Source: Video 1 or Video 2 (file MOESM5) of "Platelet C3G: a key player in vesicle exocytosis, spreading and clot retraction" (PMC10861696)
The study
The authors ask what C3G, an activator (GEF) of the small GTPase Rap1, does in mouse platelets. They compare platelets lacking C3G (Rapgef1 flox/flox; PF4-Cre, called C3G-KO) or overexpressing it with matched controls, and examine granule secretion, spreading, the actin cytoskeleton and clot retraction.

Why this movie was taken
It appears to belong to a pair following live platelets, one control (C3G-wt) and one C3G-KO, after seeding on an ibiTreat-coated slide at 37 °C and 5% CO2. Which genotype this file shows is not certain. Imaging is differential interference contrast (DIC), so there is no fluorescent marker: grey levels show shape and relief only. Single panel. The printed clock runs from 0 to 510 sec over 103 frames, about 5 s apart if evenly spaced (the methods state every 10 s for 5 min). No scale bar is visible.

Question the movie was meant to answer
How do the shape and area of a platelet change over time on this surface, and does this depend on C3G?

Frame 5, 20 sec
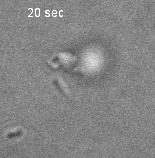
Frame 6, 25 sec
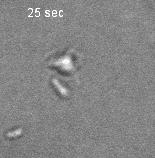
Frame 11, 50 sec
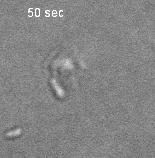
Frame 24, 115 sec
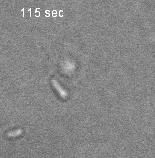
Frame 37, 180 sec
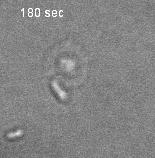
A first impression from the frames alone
One edge site appears near the final spread radius within about 15 s of settling, holds its place for about two minutes, and is later absorbed into the ring. Frames: a faint patch lies well beyond the body on this flank at 40 s. A patch or spike appears at nearly the same place at 50, 85, 145, 160 and 170 s, and the later continuous ring runs close to it. The later sheet therefore seems to fill in between early outposts more than it advances outward. Inference: a filopodium may have made an early stable adhesion that set the cell's final footprint, with branched actin then filling the gaps. If so, the filopodial stage would decide spread area, and a Rap1/integrin defect such as C3G loss could act there, before any lamella forms. The site is faint, and different short-lived spikes could occupy the same direction in turn.

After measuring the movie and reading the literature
A platelet's early spike holds its future edge
In one platelet, a faint bump stayed for nearly two minutes close to where the smooth edge later formed, but the first patch seen there was probably a different, sliding structure, and this spike-then-sheet behaviour is already known in platelets.

A platelet landing on a surface usually pushes out thin spikes, then a flat sheet. The first reader proposed that one spike site on the side away from the rod-shaped body lay near the final edge from 40 s, stayed for two minutes, and so set the final footprint.

The tests that went against this come first. The patch at 30-60 s is real, but lies 15-17 px from the centre, short of the final 21 px, and slides down the flank before fading. The left flank advances from 20.2 to 24.9 px with no fixed outpost. The partner movie has spikes but no ring, and its apparent favourite direction is no stronger than in control places. So the repeat count is 0 of 1.

What survives comes from one cell. A site at about +20 degrees holds from about 65 to 175 s and is brighter than its neighbouring gaps in 21 of 21 frames. It gives the brightest edge direction in 20 of 23 frames, but 3 of 24 empty-field controls reached 18-20, so that score alone does not prove persistence. Its edge was 17.8 px at 60-80 s and 20.5 px from about 85 s, against 21.0 px finally. Three of three chosen sites led their neighbouring gaps by 2.0-2.6 px early on; at two of three the lead fell to 0.4-0.6 px, though intervals overlap, and at the third, beside the slender body, 1.7 px remained. One gap even retreated before catching up. The sheet therefore does some filling between leading sites, but by about 2 px, and a faint arc already joins them by 60-75 s.

The cause is untested. DIC cannot show adhesion, actin type or whether the site is a filopodium or a corner of the sheet. One cell cannot link early sites to area or to C3G, and the genotype is inferred. The paper reports that C3G-KO platelets make filopodia but are late to make lamellipodia, through Rac1 and independently of Rap1, which points away from a Rap1 defect at the spike stage.

Published work covers the behaviour. PMC4776100 tracked vanishing and persistent platelet filopodia with lamellipodia forming between them, and found equal final area for both modes. PMC7281675 describes the same sequence within minutes. Sideways drift of actin bundles is known in fibroblasts (PMC7296148).

This is an ordinary case of known spreading. Whether a stable site predicts the local edge radius in many platelets remains open.

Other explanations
1. One structure that slides and re-anchors: the positions nearly touch in frames 11-13, and 5-s frames at this noise cannot exclude it. 15%. 
2. A corner or ruffle of a sheet already present (right-flank edge 18.0 px by frames 13-17); DIC cannot separate this from a filopodium. 15%. 
3. Debris, noise or fringe pattern: for it, faint signal and 3 of 24 control fields scoring 18-20 of 23; against it, absence in frames 3-4 and a positive contrast in 21 of 21 frames. 5%. 
4. Early sites set the whole footprint or spread area (the reader's idea; not exclusive with the above): early/final edge correlation is 0.68-0.79 on the right but 0.39-0.59 over all angles in frames 13-32, and slow outlines correlate anyway. The left flank speaks against it; area cannot be tested in one cell. 5%.

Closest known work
Nearest: PMC4776100 (opened by passages). Same: live platelets with tracked filopodium tips; some filopodia vanish quickly and others persist, on smooth surfaces too; lamellipodia form in between filopodia. Differs: human cells, membrane dye; final area is the same for both modes, which speaks against the filopodial stage deciding area. 
PMC7281675 (opened by passages): DIC and interference reflection at 5 s; early intermittent filopodial contacts, then stable attached filopodia, then lamellipodia. Differs: collagen IV and fibrinogen; no comparison of tip radius with final edge in the passages read. 
PMC4167701 (opened by passages): fibroblasts; filopodial adhesions overrun by the lamellipodium; its introduction says first filopodial adhesion sites often direct later adhesions. 
PMC7296148 (opened by passages): sideways drift and fusion of actin bundles in fibroblasts, like the sliding patch. 
PMC2639383 (opened by passages): filopodial Arp2/3 as a possible precursor of lamellipodial expansion. 
Left as new: only the untested local relation between the radius of a stable site and the later edge.

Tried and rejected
One continuous site from frame 9 to 35 (tracking favours a sliding patch, then a separate site). The early edge as predictor of the whole footprint (left flank fails). Repeat of a persistent direction in file 6 (within its control range). My own first null of four control fields (too few; replaced by 24). Drift as the cause (17 of 23 frames without registration). Edge estimates in frames 8-12 were unreliable and not used. The shared clockwise drift of the right patch and left track was not pursued: two tracks, one cell.

